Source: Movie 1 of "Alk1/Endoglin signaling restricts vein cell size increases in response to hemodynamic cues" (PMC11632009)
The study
The authors image living zebrafish embryos to ask how the diameters of the main artery (dorsal aorta) and main vein (posterior cardinal vein), and the size and shape of their endothelial cells, are set, and what blood flow and the BMP pathway components Endoglin and Alk1 do in this.

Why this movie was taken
It is one of four time-lapses of the tail vessels of wildtype and endoglin (eng mu130) mutant embryos, used to measure artery and vein diameters every hour in anterior and posterior tail segments. The file does not say which genotype or segment this is. Single greyscale confocal panel; the marker is not stated for this movie, but is probably an endothelial fli1a reporter pair (lifeactGFP for actin, nEGFP for nuclei). The tail region contains the artery, the vein with its caudal plexus, and intersegmental vessels. Printed clock 50 to 72 hpf (hours post fertilization); 23 frames, so about 1 h apart. Scale bar 20 µm.

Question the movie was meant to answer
Do the diameters of the tail artery and tail vein change over this period, and if so, when and in which vessel?

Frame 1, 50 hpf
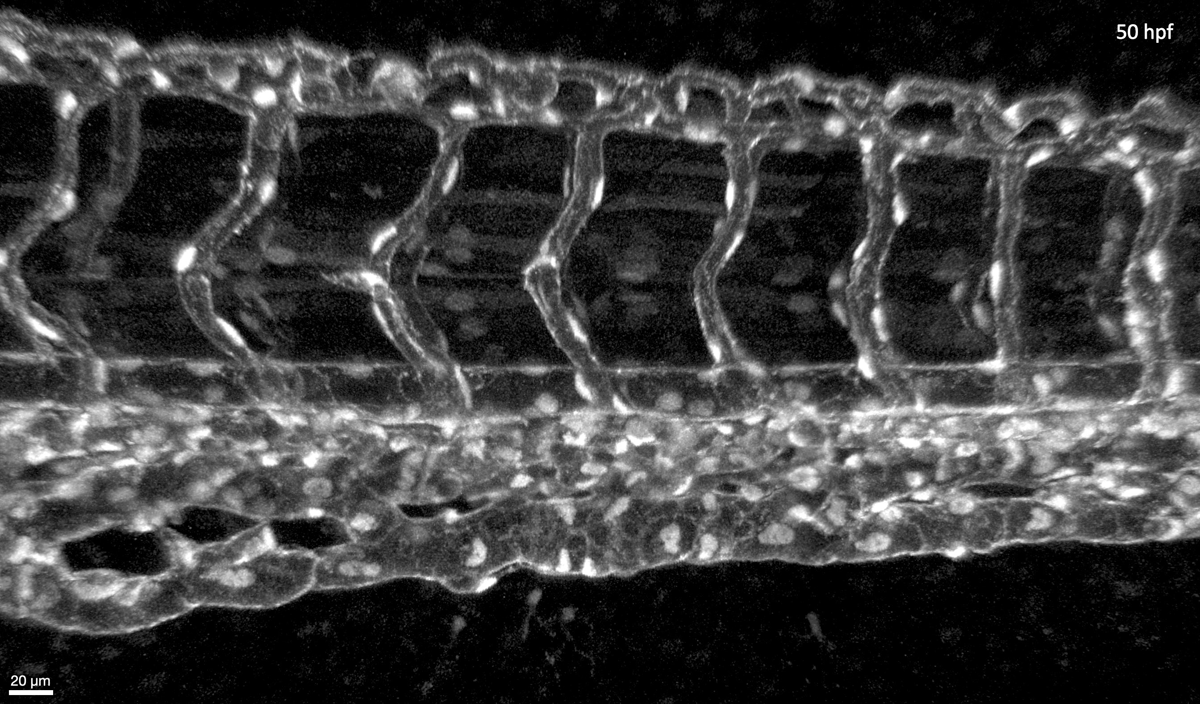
The tail's main circulation loop is already lumenised and patterned. The dorsal aorta carries blood tailward, and the posterior cardinal vein and its caudal plexus return it. Intersegmental vessels rise between the muscle blocks to the dorsal longitudinal vessel. All are lined by a single layer of endothelial cells, so a vessel's diameter depends on how many cells share its circumference and on their size, shape and alignment. Other work shows that endothelial cells sense flow, and that Endoglin and Alk1 link this to BMP signalling; in their absence, zebrafish vessels can enlarge and form shunts. The experiment asks whether each trunk vessel's calibre changes from 50 to 72 hpf; the genotype here is not given.

At 50 hpf the aorta is a straight, even tube, roughly 20 µm across, with intersegmental vessels joining it. Its thin walls and sparse nuclei suggest flattened cells. The venous bed below is several times deeper and rich in nuclei, with avascular gaps in its ventral part where plexus channels still run separately. Some of its rounded labelled cells could be blood cells or progenitors, since fli1a reporters can mark these too. Bright nuclei and outlined walls fit the probable nuclear and actin reporters. Open lumens suggest perfusion, but flow itself is not visible.

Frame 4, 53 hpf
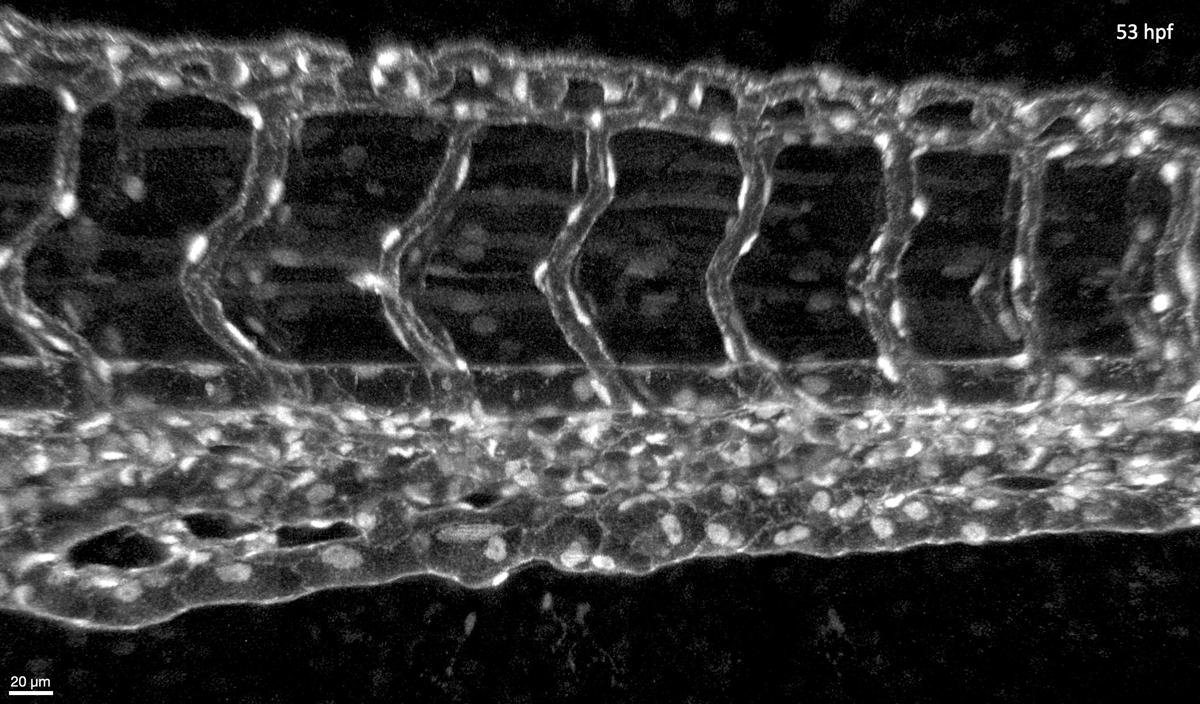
The venous plexus begins to consolidate over these three hours, while the aorta broadly holds its calibre. The aortic walls stay about 20-21 µm apart; at the anterior end the floor sinks 2-3 µm away from the roof, so any widening is slight and local.

Ventrally, the avascular gaps between venous channels lose about half their combined area, the mid-segment one shrinking to a remnant. The flanking channels are probably expanding or fusing around this tissue; in other embryos the ventral plexus loses its loops and becomes a uniform caudal vein by about 60 hpf (PMC8318303). The ventral border does not bulge outward, so the bed is reorganising internally rather than enlarging. Many labelled cells in it change position from hour to hour, but endothelial migration cannot be separated from blood-cell turnover.

A streaked cell in the ventral vein may be moving during the scan, a hint of flow. The intersegmental vessels spread progressively tailward, suggesting that the tail is elongating. One deeper, dimmer intersegmental vessel near the anterior end can be followed down from the dorsal vessel at 50 hpf, but from 52 hpf fades out near a rounded nucleus; it may be regressing, or its lower part may have slipped beyond the imaged depth.

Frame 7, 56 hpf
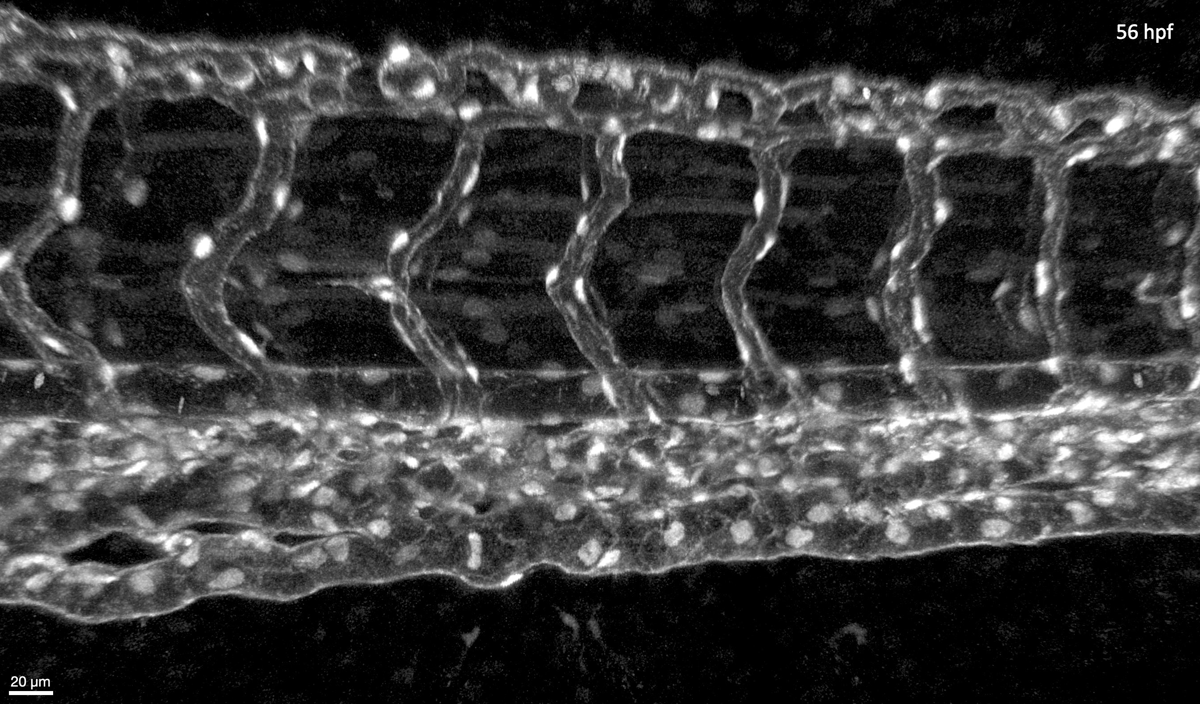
The plexus keeps consolidating and its anterior part starts to become shallower, while the aorta is at its widest. In the ventral venous bed, the mid-segment gap and the more tailward one have all but closed, and the anterior gaps flatten, the largest most slowly. The anterior ventral wall also draws in by about 5 µm, whereas the rest moves only about 1 µm, so the vein is merging channels and shrinking rather than widening. Partial fusion cannot be told from channels pressing against each other.

The aortic walls are about 22 µm apart, perhaps a micrometre more than at 50 hpf and close to my error. A small dark pocket under the mid-segment aortic floor, visible since about 53 hpf, persists as a slit. Small bright cells appear in the aortic lumen at different places each hour. They are probably labelled blood cells caught in transit, better evidence of perfusion than the single venous streak, though speed cannot be read.

The more tailward intersegmental vessels shift further while anterior ones barely move, supporting continued elongation. At one intersegmental bend, the short stub already present at 50 hpf shortens, then sends out a thin process toward the head from 55 hpf, probably an endothelial or lymphatic-precursor protrusion along the horizontal myoseptum.

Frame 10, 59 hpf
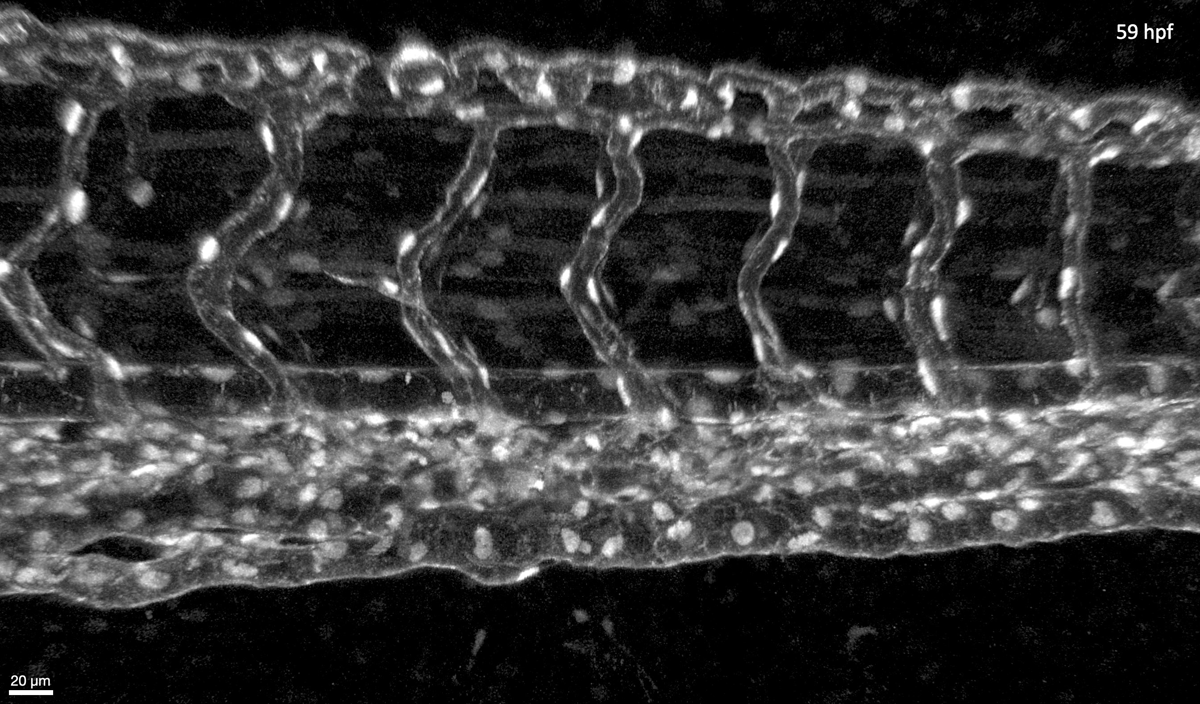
The venous side now becomes shallower fastest at its anterior end, while the aorta keeps its calibre. The ventral wall of the anterior venous bed draws dorsally and its bulge flattens, taking roughly 7 µm off a bed about 87 µm deep; the more tailward border moves only 1-2 µm. The remaining large avascular gap loses about half its area, but that is worth only a micrometre or so of depth, so loss of tissue between channels is insufficient to explain the reduction. The venous channels themselves are probably compacting as endothelial cells rearrange or contract, though changing blood pressure or body growth could contribute.

The ventral channel still has a bright longitudinal partition along its dorsal side, so channel fusion is incomplete. Aortic walls remain parallel, about 21-22 µm apart with no clear trend, and small labelled cells still appear at changing positions in the lumen, consistent with continued perfusion.

The intersegmental vessel's headward process swings dorsally without net extension, suggesting exploratory protrusion rather than stable outgrowth. Tailward intersegmental vessels continue to spread apart from the anterior ones, again suggesting elongation.

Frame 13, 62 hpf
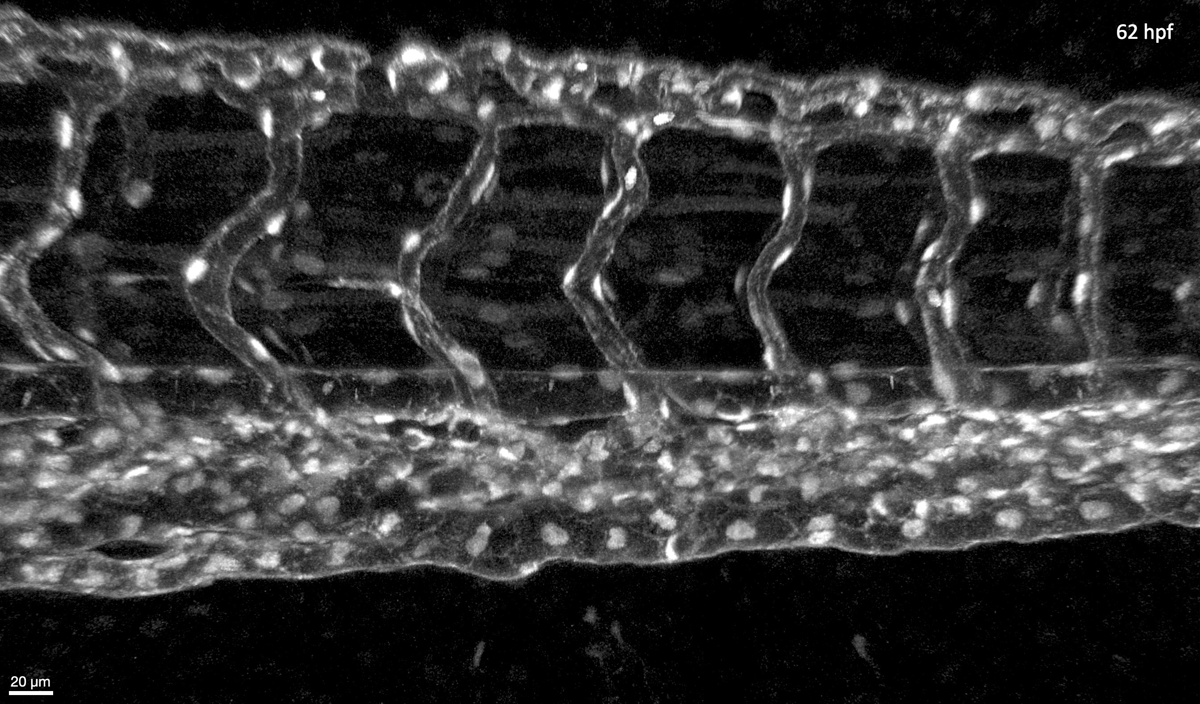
The aorta begins to narrow as the anterior vein continues to compact. The distance between the aortic walls falls from about 21 µm at 59-60 hpf to about 19-20 µm at 62 hpf: the floor rises toward a roof that stays in place against the surrounding muscle. One hour's step is near my error, but several places along the vessel show it. In other wildtype embryos, aortic endothelial cells elongate along the flow between 48 and 72 hpf as the diameter falls (PMC11392406); the cell outlines needed to test that are not resolved here.

The ventral venous wall draws in by about 2-3 µm, now tailward as well as anteriorly, and the remaining avascular gap shrinks slowly. The longitudinal partition above the ventral channel looks patchier, with clumped cells along it, but stretches of line remain, so its channels need not have joined.

The dark pockets beneath the mid-segment aortic floor are now clearer, and another lies at the anterior end. The rising floor may be pulling away from the venous roof there, or a small venous lumen may be opening.

Small rounded cells appear transiently in intersegmental vessels, probably blood cells, consistent with continued perfusion. The headward process swings back to the midline without net extension, supporting exploratory behaviour.

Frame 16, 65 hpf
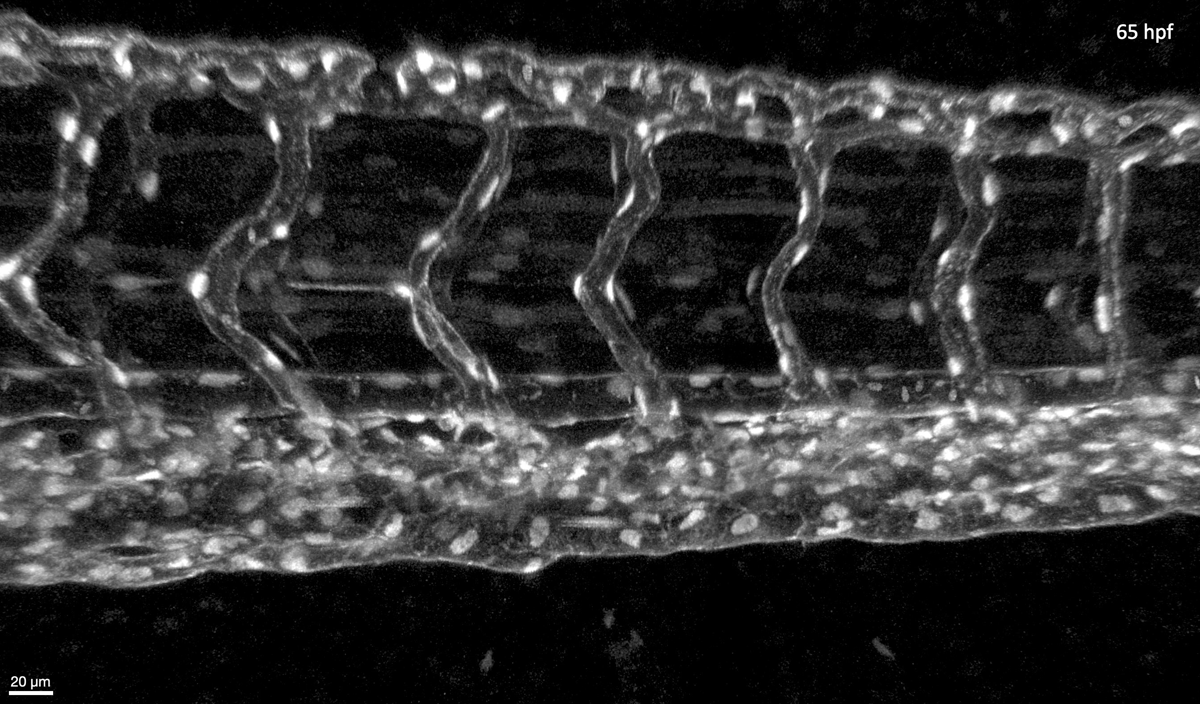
Aorta and vein now narrow together. The aorta loses another 1-2 µm, to about 18 µm, as its floor continues to rise toward the roof all along the segment. Endothelial cells are probably elongating, shrinking or rearranging around a smaller circumference, although a lower distending pressure could do the same.

Venous compaction reaches tailward: the ventral wall draws dorsally by roughly 3-6 µm along the whole segment, including the tailward part that moved little before, and the last clear anterior avascular gap shrinks to a faint slit. Plexus channels are probably merging or pressing together as the whole bed becomes shallower. Tailward, the cells of the internal partition form elongated, nearly continuous strands, so they may be realigning along the vein while channels remain partly separate. The dark pockets beneath the aortic floor lengthen as the floor lifts, favouring a real separation or small lumen.

A lengthwise streak in the ventral vein suggests flow, and a cluster of small oval profiles in the tailward aorta is probably blood cells, or a few cells imaged repeatedly through the stack. The headward process straightens and lengthens from roughly 40 to 50 µm, now favouring guided outgrowth along the horizontal myoseptum over mere exploration.

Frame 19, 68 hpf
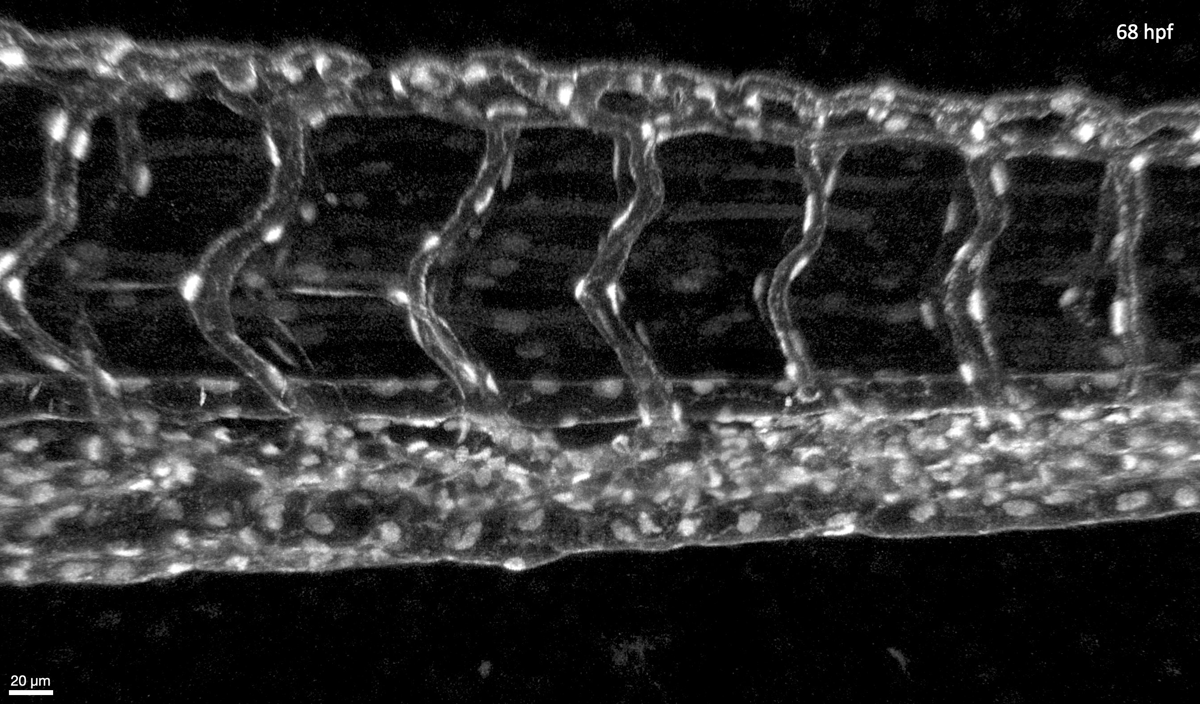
The aorta and the venous bed both keep shrinking. The aorta falls to about 16-17 µm, its floor still rising relative to the roof, so the narrowing is now well beyond my error. The ventral venous wall comes about 3-4 µm closer to the aortic roof along the whole segment, slightly less than in the previous three hours; the whole tail shifts ventrally between 67 and 68 hpf, which hides part of this.

The last clear anterior slit closes, and a more even ventral channel shows through, with oval nuclei spread over it that probably belong to flattened endothelium. The elongated tailward strands give way to more rounded profiles, so my suggestion of stable realignment along the vein is weakened.

Beneath the aorta, the dark pockets lengthen into larger spaces, crossed by a few bright strands. The artery and venous roof are probably separating as the arterial floor rises, though a venous lumen is still possible.

The headward process no longer lengthens, but a second thin strand along the myoseptum, headward of the neighbouring intersegmental vessel, becomes clearer and reaches that vessel's bend. The intersegmental vessels keep spreading apart, consistent with elongation.

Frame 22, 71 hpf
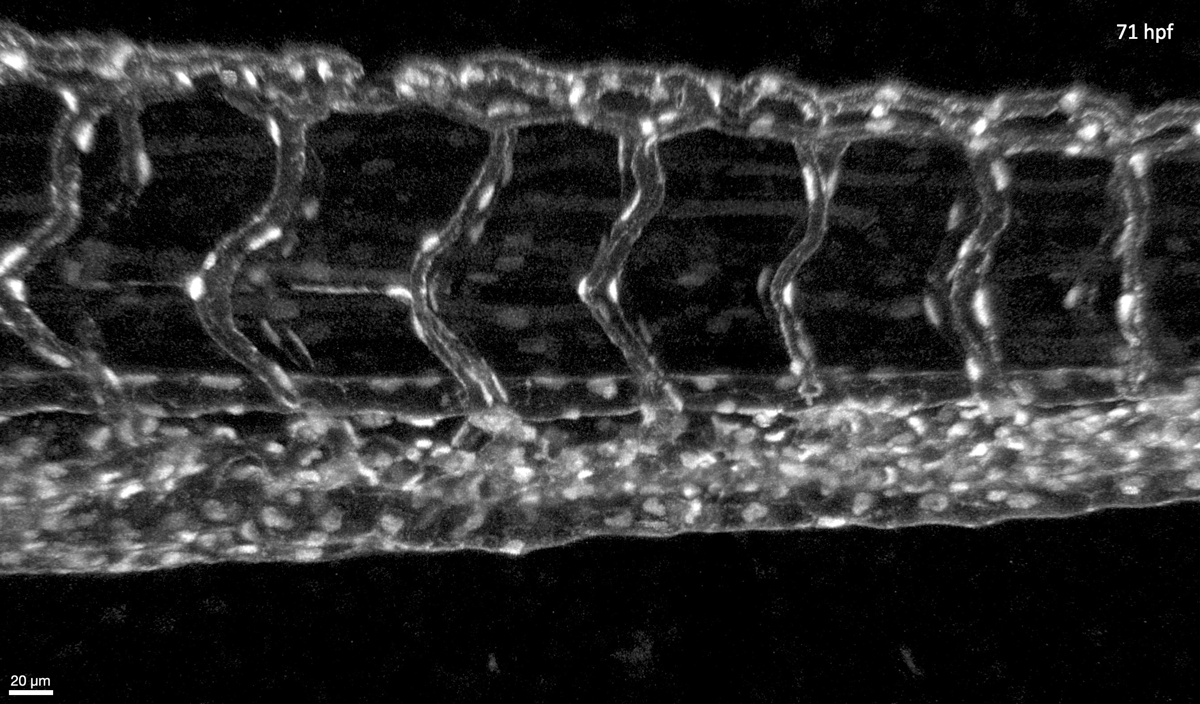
The aorta continues to narrow, to about 15 µm by 71 hpf. Its floor rises by roughly another 1-2 µm relative to the roof; the roof itself moves only with the surrounding muscle, so the artery is losing calibre from its ventral side rather than moving toward the notochord. Its endothelial cells may be shrinking, elongating or rearranging around a smaller circumference, though lower distending pressure could also do this.

The ventral venous wall comes a further 3-5 µm closer to the aortic roof. Part of that distance is aortic narrowing, leaving about 1-4 µm of depth lost below the aortic floor, and the vein's own share is probably larger because the spaces between artery and vein widen. Mid-segment these dark spaces keep their height, and anteriorly they lengthen, so progressive separation of the arterial floor from the venous roof still fits; a lumen there is not excluded.

Elongated bodies appear briefly in the ventral vein at 69 and 70 hpf, probably passing blood cells. At one anterior intersegmental bend, a small bright body appears beside the nucleus at 71 hpf; it could be a blood cell, and a division cannot be claimed from it. The headward process holds its length, while the second strand fades. Intersegmental spacing hardly changes now, so the segment has nearly stopped lengthening.

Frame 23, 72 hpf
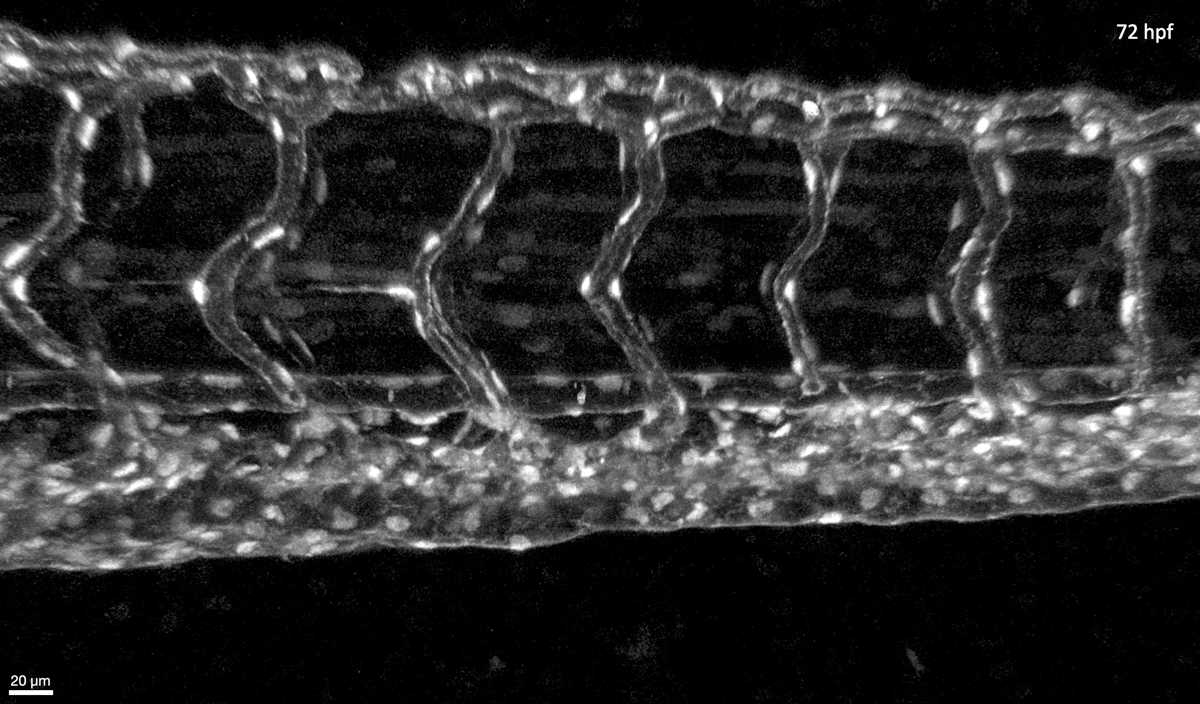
By 72 hpf both trunk vessels are clearly smaller than at 50 hpf, though this last hour adds little. The aortic floor rises slightly more than its roof anteriorly, so the artery probably narrows by another micrometre or less, close to my error, and now measures about 15 µm. The ventral venous wall comes up to 2 µm closer to the aortic roof, also near my error. Dark spaces beneath the aorta persist and are at their largest, fitting an arterial floor that has lifted away from the venous roof, or an unlabelled lumen.

Small, striped bodies appear inside the aorta, probably blood cells displaced between scan lines, so perfusion seems to continue and complete loss of flow need not explain the narrowing. The small body beside the anterior intersegmental bend disappears, so it was probably also a blood cell. The headward process does not advance.

Overall, the vein shrinks first at its anterior end, from about 55 hpf, and along the whole segment after about 62 hpf; the aorta narrows steadily from about 61 hpf. Endothelial shape change or rearrangement could explain both, but genotype and cell outlines are needed.

